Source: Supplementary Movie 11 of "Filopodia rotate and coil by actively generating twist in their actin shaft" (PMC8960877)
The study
The authors film filopodia, and filopodium-like membrane tethers pulled from cells with optical tweezers, in several cultured cell types. They track shape and movement, measure the forces on the trapped bead, and model actin and myosin in a narrow channel.

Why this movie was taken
It is an example of a tether extracted from a mouse embryonic stem cell (line HV.5.1), alongside similar tethers from MCF7 cells. The cell expresses EGFP Lifeact-7, which labels F-actin (cyan). A vitronectin-coated bead, 4.95 µm across, is used to pull the tether; vitronectin binds integrins in the cell membrane. In these assays an optical trap holds the bead. The bead is seen by reflected light; the caption calls it grey, but in this file it appears red. Single confocal view, with the cell at the top, the bead below and the tether between them. The culture medium, frame interval, total time and scale bar are not stated for this movie.

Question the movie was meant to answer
How does a tether pulled from a stem cell look and behave over time after it has been extracted?

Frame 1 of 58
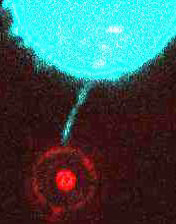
A mouse embryonic stem cell is being held by a thin tube of its own plasma membrane, pulled out by a trapped bead whose vitronectin coat binds integrins on the cell surface. In other work, a freshly pulled tether starts without actin, under membrane tension that draws it back toward the cell, and F-actin then grows into it (PMC10711657). In tethers pulled from axons, such actin grows, shrinks and often buckles helically; its pulling there did not need myosin II (PMC13578904), although myosin pulling or twisting is another candidate. The experiment asks how this tether behaves: whether it stays straight, bends, shortens or drags the bead.

At this moment the tether is already drawn out and attached at both ends. It spans about 6 µm, slightly more than one bead diameter, and is nearly straight apart from a slight bend where it joins the cell, as expected for a tube under tension. Lifeact signal already runs along almost its whole length, so F-actin has probably entered, though unbound Lifeact in the cytoplasm could contribute. The signal is uneven, stronger near the base and in the stretch approaching the bead, and weaker between them, which suggests patchy actin or a varying tube width. The cell body is saturated, so its cortex cannot be judged.

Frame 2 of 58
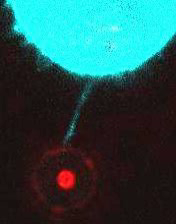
The tether is holding steady: the membrane tube still joins cell and bead at about the same length, and the bead has barely moved. Its pull and the trap's restoring force are therefore close to balanced, with no sign yet of actin and myosin hauling the bead in. The tube runs slightly straighter toward the bead than before, which fits a tube under tension, but the shift is too small to call a bending or straightening event.

Lifeact still extends along most of the tether, with the same two brighter stretches, near the base and before the bead. Relative to the dimmer middle they stand out about as much as before, so the patchiness repeats and is probably a real difference in actin or tube width. The tether looks about half as bright overall, but background and cell fell with it, so this is not evidence of actin loss.

The saturated cell edge sits further in all around, not just on one flank, as expected when the whole picture darkens. The faint Lifeact-containing fringe left outside it could be small surface protrusions, but blur makes that uncertain.

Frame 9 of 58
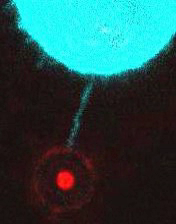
The tether is no longer just a quietly taut tube: it flexes sideways while cell and bead stay at nearly the same separation. It bowed, then showed a slight kink in its bead-side half that next appeared closer to the bead, and it is now almost straight again, with its far end meeting the bead about half a micrometre to one side. Bare membrane under tension should stay straight, so such bends probably mean that an actin core is being compressed or twisted inside. Myosin near the base could do this, as could stress within the actin itself, but motion during scanning or out of the focal plane could also contribute, and two frames of kinking do not establish a travelling buckle.

The cell has begun to shift sideways past the bead, by about 0.3 µm and in the same direction as the tether's far end. Cell movement or stage drift could cause this, since the trap holds the bead in place.

Lifeact is now more continuous along the shaft, with the mid-tether gap largely filled, consistent with actin extending or rearranging there, although a changing tube width or focus remains possible. The bead has not been drawn in, so any internal force has produced no visible net retraction.

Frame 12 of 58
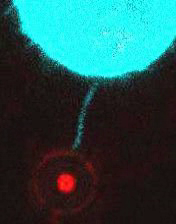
The tether keeps flexing without shortening, so the force bending it is being absorbed inside the tube rather than moving the bead. It bows toward the same side twice, partly straightening in between, and now bends gently in its cell-side half. Bending that recurs at constant length strengthens the case for an actin core that is intermittently compressed or twisted, perhaps by myosin near the base. The deflection is only about 0.3 µm, though, so a tilt out of the focal plane or motion during scanning could still contribute.

Both ends have also moved sideways in the same direction. The base has moved with the cell, whose whole outline continues to shift sideways relative to the bead, so the base need not be sliding through the membrane. The far end has gone further, about 0.5 µm around the bead. The marks on the bead's rim have not turned with it, so a shifting adhesion is likelier than bead rotation, unless those marks are optical. Cell and bead have moved slightly in the same direction, which is not retraction. Lifeact remains continuous along the shaft, with no visible break at the bend, so any actin core has probably bent without severing.

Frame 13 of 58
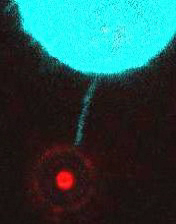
The tether has partly relaxed from its bend: it runs straighter from cell to bead, keeping a gentle curve of about 0.2 µm, so the flexing remains reversible. Membrane tension, and the elasticity of any actin core, would straighten the tube once an internal compressive or twisting load eased. A bend that swung out of the focal plane could look the same, so this one relaxation does not show that myosin let go.

The cell margin and bead have shifted together by roughly a quarter of a micrometre in the same direction, leaving the tether length essentially unchanged. This is not retraction into the cell; a shift of the whole image is the simplest explanation, although the cell drawing back with the bead in tow cannot be excluded. The far end meets the bead at most 0.1 µm further to one side, too little to call movement. Lifeact still runs continuously along the shaft, with no measurable dimming near the base.

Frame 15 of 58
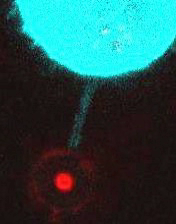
The tether bends and recovers once more without shortening: it curves gently, its bead-side half turning more upright, then returns to nearly straight while cell and bead keep their separation. Any compression or twisting of an actin core therefore still produces no net pull on the bead.

In the latest frame the Lifeact band along the whole shaft is broader and fainter, but its total signal across the tube is unchanged. The same actin has been spread over a wider band, which fits fast motion of the tether during scanning better than actin loss; real swelling of the tube, or loosening of its actin, would need to persist. Lifeact remains continuous to the bead, so there is no sign of a break or of actin withdrawing.

Cell margin and bead have moved back together by about 0.2 µm, reversing the earlier shift, which favours a whole-image shift over the cell hauling the bead. The far end has moved back around the bead by only about 0.1 µm and still sits roughly 0.9 µm from where it met the bead at the start, so most of that displacement has lasted.

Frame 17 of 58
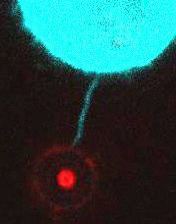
The tether has bent again, now with a mild double curve: its cell-side third leans more obliquely, the middle runs more upright, and a short bead-side end turns back the other way. Bends in opposite directions along one tube are hard to explain by membrane tension alone, and fit an actin core buckling or coiling under compression or twist. A single frame in one plane cannot show a helix, however, and motion during scanning could add some curvature.

Before this bend, the broad, faint Lifeact band had sharpened into a thin, nearly straight shaft within one frame. That argues against lasting swelling or actin loosening, and supports blur from motion or focus as the cause. Lifeact remains continuous through the bends, with no sign of severing.

The base has moved sideways by roughly 0.2 µm, as has the cell outline, so the cell is carrying the tether base with it rather than the base sliding along the surface. The far end, turned back by the bend, meets the bead about 0.2 µm closer to the bead's midline. Cell and bead again moved together, so their separation is unchanged and no net retraction is visible.

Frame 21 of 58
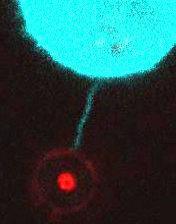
The tether has gone through another bend cycle and now carries its clearest serpentine shape: oblique at the cell, steep, oblique through the middle, then steep again before the bead. It first relaxed to nearly straight, bent mildly near the bead, then became wavy in the latest frame. Alternating bends strengthen the case for an actin core that buckles or coils, though one plane cannot reveal a helix.

The timing suggests another contributor besides myosin. Just before the wavy shape appeared, cell and bead were slightly farther apart; the cell then came roughly 0.3 µm closer while the bead stayed nearly put. Bare membrane under tension should take up that slack and stay straight, whereas a stiff core would probably buckle. The bead's reflection was distorted for one frame, however, so its displacement then is uncertain.

The bead shows no sustained pull toward the cell, and Lifeact stays continuous through the bends, with no visible severing.

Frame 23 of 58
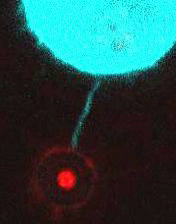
The tether has largely let go of its serpentine shape within a single frame, running almost straight from cell to bead, and then begun to bend again mildly, with its bead-side end turning steeper. The sharp bend at the base opened most of the way and then partly returned, so even the waviest shape so far was elastic and reversible. That fits an actin core that probably buckled or coiled without breaking, then was straightened by membrane tension or its own stiffness.

The cell margin drew back roughly 0.2 µm as the tube straightened, and the bead moved the same way by slightly less at first. A small stretch may therefore have removed the slack I suggested earlier, but the difference is near the measurement limit. By the latest frame the separation is essentially unchanged, yet the bend has partly returned, so slack alone may not explain it; internal actin–myosin forces or motion during scanning remain possible.

The bead shows no net pull toward the cell, and Lifeact stays continuous along the shaft.

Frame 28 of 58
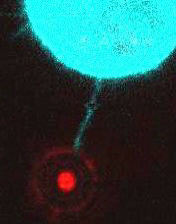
The tether goes through another bend cycle without shortening appreciably, and the bend now sits in a different part of the tube. The tube first turns steeper near the cell, runs almost straight again, then curves in its cell-side half: it leaves the cell steeply and slants through the middle toward the bead. A bend whose position varies suits a flexible actin core under changing compression or twist better than one fixed hinge, but it does not establish a travelling coil.

The cell margin has advanced about 0.3 µm toward the bead, and the bead has moved the same way by only about half as much, so the ends are roughly 0.2 µm closer. Slight slack could again contribute to bending; there is no net pull on the bead toward the cell. The whole cell also keeps shifting sideways past the bead, taking the tether base along.

Lifeact along the cell-side quarter has faded over several frames, by about a quarter, while the bead-side half has kept its signal. Bleaching would dim both, so either actin is thinning near the base or that stretch has tilted out of the focal plane as the cell moves. On the cell's flank, the Lifeact fringe has narrowed to a small projection visible for several frames, perhaps a natural protrusion.

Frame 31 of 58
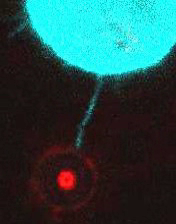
The tether again passes from a smooth curve to a multiply bent shape, this time without obvious slack. The cell margin first draws back about 0.3 µm while the bead stays nearly put, and the tube opens into one smooth arc, bowing to the opposite side from its earlier large bows, its far end swinging sideways. It then becomes serpentine, the far end returns, and the cell-side half straightens, leaving a short kink nearer the bead. The ends remain slightly farther apart than before, which weakens the slack explanation I offered earlier and favours internal compression or twist of an actin core, perhaps driven by myosin; scanning or out-of-plane motion could still contribute.

As the bends appear, the bead shifts roughly 0.1 µm toward the cell. A weak pull is possible, but this is within its earlier wobble.

The cell-side stretch looks sharp again, but its total Lifeact signal stays about a third below the early frames, so the fading there was not a passing blur. Actin thinning near the base, or a lasting tilt of that stretch out of the focal plane, could explain it. On the cell's flank, the small projection is now a clearer thin, Lifeact-containing process, probably a filopodium or retraction fibre.

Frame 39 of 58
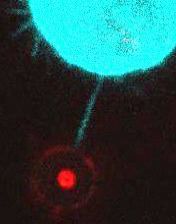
The tether has lost its sharp kink and settled into gentler shapes. The kink opens into a smooth curve almost at once, the tube nearly straightens, bows mildly again, and now runs almost straight to the bead. Any actin core has therefore unbent without severing, and Lifeact remains continuous. The bead has settled less than 0.1 µm nearer the cell and stays there, too little to separate a weak steady pull from image drift. The cell margin at the base is at most 0.1 µm closer to the bead, yet the tube is straighter, so end separation alone still does not predict bending. Lower internal load is one explanation, but a bend turned out of the plane would look similar.

The cell's flank now carries three thin Lifeact-containing processes. The original one persists, while a second emerges lower down as a diffuse tuft that becomes a distinct process, and a third is clear only now. The whole cell has meanwhile shifted another 0.2–0.3 µm sideways, away from this flank's side, with its opposite margin moving out by the same amount. The flank has therefore not retracted into the cell. Filopodia growing out are plausible, while retraction fibres left behind as the cell moves, or a focus change, could also expose them. A faint Lifeact haze has also appeared beyond the tether base on the other side.

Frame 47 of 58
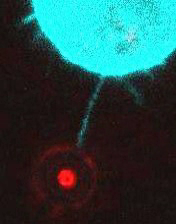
The tether starts another bend cycle while the cell's own protrusions are remodelled around it. From nearly straight it bows progressively, its bead-side half steepening, then becomes serpentine with a short hook at the bead. One frame later the hook has largely opened, leaving a mild curve. The ends keep almost the same separation and the bead moves no more than its usual wobble, so an actin core probably buckled or coiled and recovered elastically, without measurable pull on the bead; bending out of the plane could shape part of this. Lifeact stays continuous.

On the flank, the upper two processes converge and are replaced by one brighter, shorter process, while the lowest collapses into a diffuse tuft. Merging, retraction or tilting out of focus could each explain this, but such mobility suits filopodia better than anchored retraction fibres.

On the other side of the tether base, faint haze resolves into a distinct Lifeact-containing process about 2 µm long, probably a filopodium. It is already sweeping: within two frames it swings some 30° away from the cell surface toward the tether, its tip travelling more than 1 µm. It probably swung into the focal plane rather than growing from nothing.

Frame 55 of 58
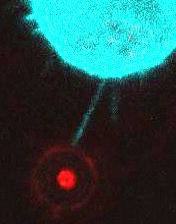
The cell sweeps its free process steadily toward the tether, so this protrusion moves persistently rather than just flickering in and out of focus. From slanting away from the tether, the process swings about 35° to point almost straight outward, its tip travelling roughly 2–2.5 µm while its root shifts nearly 1 µm along the surface. The tether base barely moves, which argues against the whole cell turning. A filopodium whose actin shaft is rotated or twisted at its base could sweep this way; cortical flow or fluid drag might contribute. Its tip now reaches farther from the cell, through growth or a change in tilt, while its root has dimmed.

The tether bows mildly, straightens, kinks sharply beside the bead, then straightens again within a frame. Its Lifeact-labelled shaft stays continuous and the bead is not drawn in. The cell margin has come about 0.2 µm closer, yet the tube ends straight, so slack alone still does not predict bending. On the flank, the bright process has shortened to a stub, consistent with retraction or tilting out of focus.

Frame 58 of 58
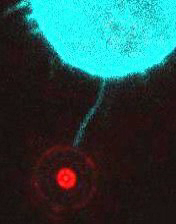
The tether ends the movie still flexing and still attached, so its internal load is bending it without reeling in the bead. It curves slightly, straightens almost fully, then takes a clear double bend: steep at the cell, oblique through the middle and steeper again toward the bead. Cell margin and bead stay in place within their usual wobble, so this bend needs no visible slack. It fits an actin core that probably buckles or coils, perhaps under myosin-driven twist, although neither myosin nor a helix is visible here. Lifeact remains continuous through both bends.

The free process keeps drifting toward the tether as it broadens, dims and disappears. Its tip stayed about as far from the cell while fading, so a sweep out of the focal plane is likelier than retraction, though actin loss is possible. On the flank, a Lifeact-containing process emerges over two frames, first as a short bright stub and then about 2 µm long, close to the edge of the imaged field. It is probably a filopodium swinging or sliding into view, though fast growth cannot be excluded without a frame interval.

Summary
A mouse embryonic stem cell is tethered to a trapped vitronectin-coated bead by a membrane tube about 6 µm long. Membrane tension tends to straighten the tube, while F-actin that has probably entered it can resist compression and twist. No frame interval is given, so times are frame numbers.

At frame 1 the tether is already extracted, nearly straight and Lifeact-positive along most of its length. By frame 9 it flexes, and Lifeact looks more continuous. It then cycles between nearly straight (22, 34, 55) and bent, with bows of about 0.3 µm (10, 29, 44) and double or serpentine bends at 17, 21, 30, 46 and 58, often recovering within one or two frames. It never visibly breaks, and the bead is not reeled in. An actin core that buckles or coils and recovers elastically fits this, perhaps driven by myosin, which is not labelled. Lifeact near the base falls by about a third to two-fifths between frames 20 and 30 and stays low, while the bead-side half keeps its signal.

The whole cell shifts about 1.5 µm sideways past the bead between frames 2 and 47, then stops. The flank shows a small process by frame 28 and three by 39, then remodels. Another process near the tether sweeps about 60° toward it between 45 and 55, then fades by 58.

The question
The extracted tether persists to the end as a thin, Lifeact-containing tube that repeatedly bends and straightens without sustained shortening. Frames 22 and 55 show it nearly straight; 21 and 58 show opposed bends along one tube. The gap between cell and bead stays within about 5% of 6.2 µm for nearly the whole movie. The bead settles about 0.1 µm nearer the cell after frame 33, too little to separate a weak steady pull from image drift.

The movie answers the question clearly for appearance and qualitative behaviour, and only partly for mechanism. One focal plane cannot separate a helix from a planar buckle, Lifeact does not report myosin or twist, and force is not shown. Without a frame interval, bending rates cannot be given, and initial actin entry precedes the movie. The MCF7 tether of the companion movie also bends into waves and straightens, so the behaviour is not special to stem cells.

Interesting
1. Bending is not predicted by end separation: across the movie the two are uncorrelated, and the large arc at 29 appears as the ends move apart. From one frame to the next there is a weak tendency to bend as the gap shortens, so slack may contribute. In tethers pulled from axons, actin buckles helically as it detaches and retracts, and its pulling does not need myosin II (PMC13578904), so myosin is only one candidate here. Moderate confidence. Test: fast volumetric imaging with trap-force recording, with and without myosin, formin or cofilin inhibition.

2. The cell's own processes move too, most clearly in the sweep at 45–55, when the cell itself barely moves. Natural filopodia and the tether may share a base-driven twisting mechanism. The sweep is clear; the shared cause is speculative. Test: track both in three dimensions while perturbing myosin, with passive beads nearby to exclude flow.

3. Both tether ends shift about 1 µm in the same direction, but for different reasons. The base is mostly carried by the drifting cell, lagging its outline by up to about 0.7 µm as if the tether held it back through fluid membrane. The far end moves early, mostly before frame 13, while the marks on the bead's rim do not turn, so the adhesion probably slid over the bead. The shifts are fairly certain; cell migration and stage drift cannot be told apart. Test: use marked beads, labelled integrin and a fixed landmark on the coverslip.

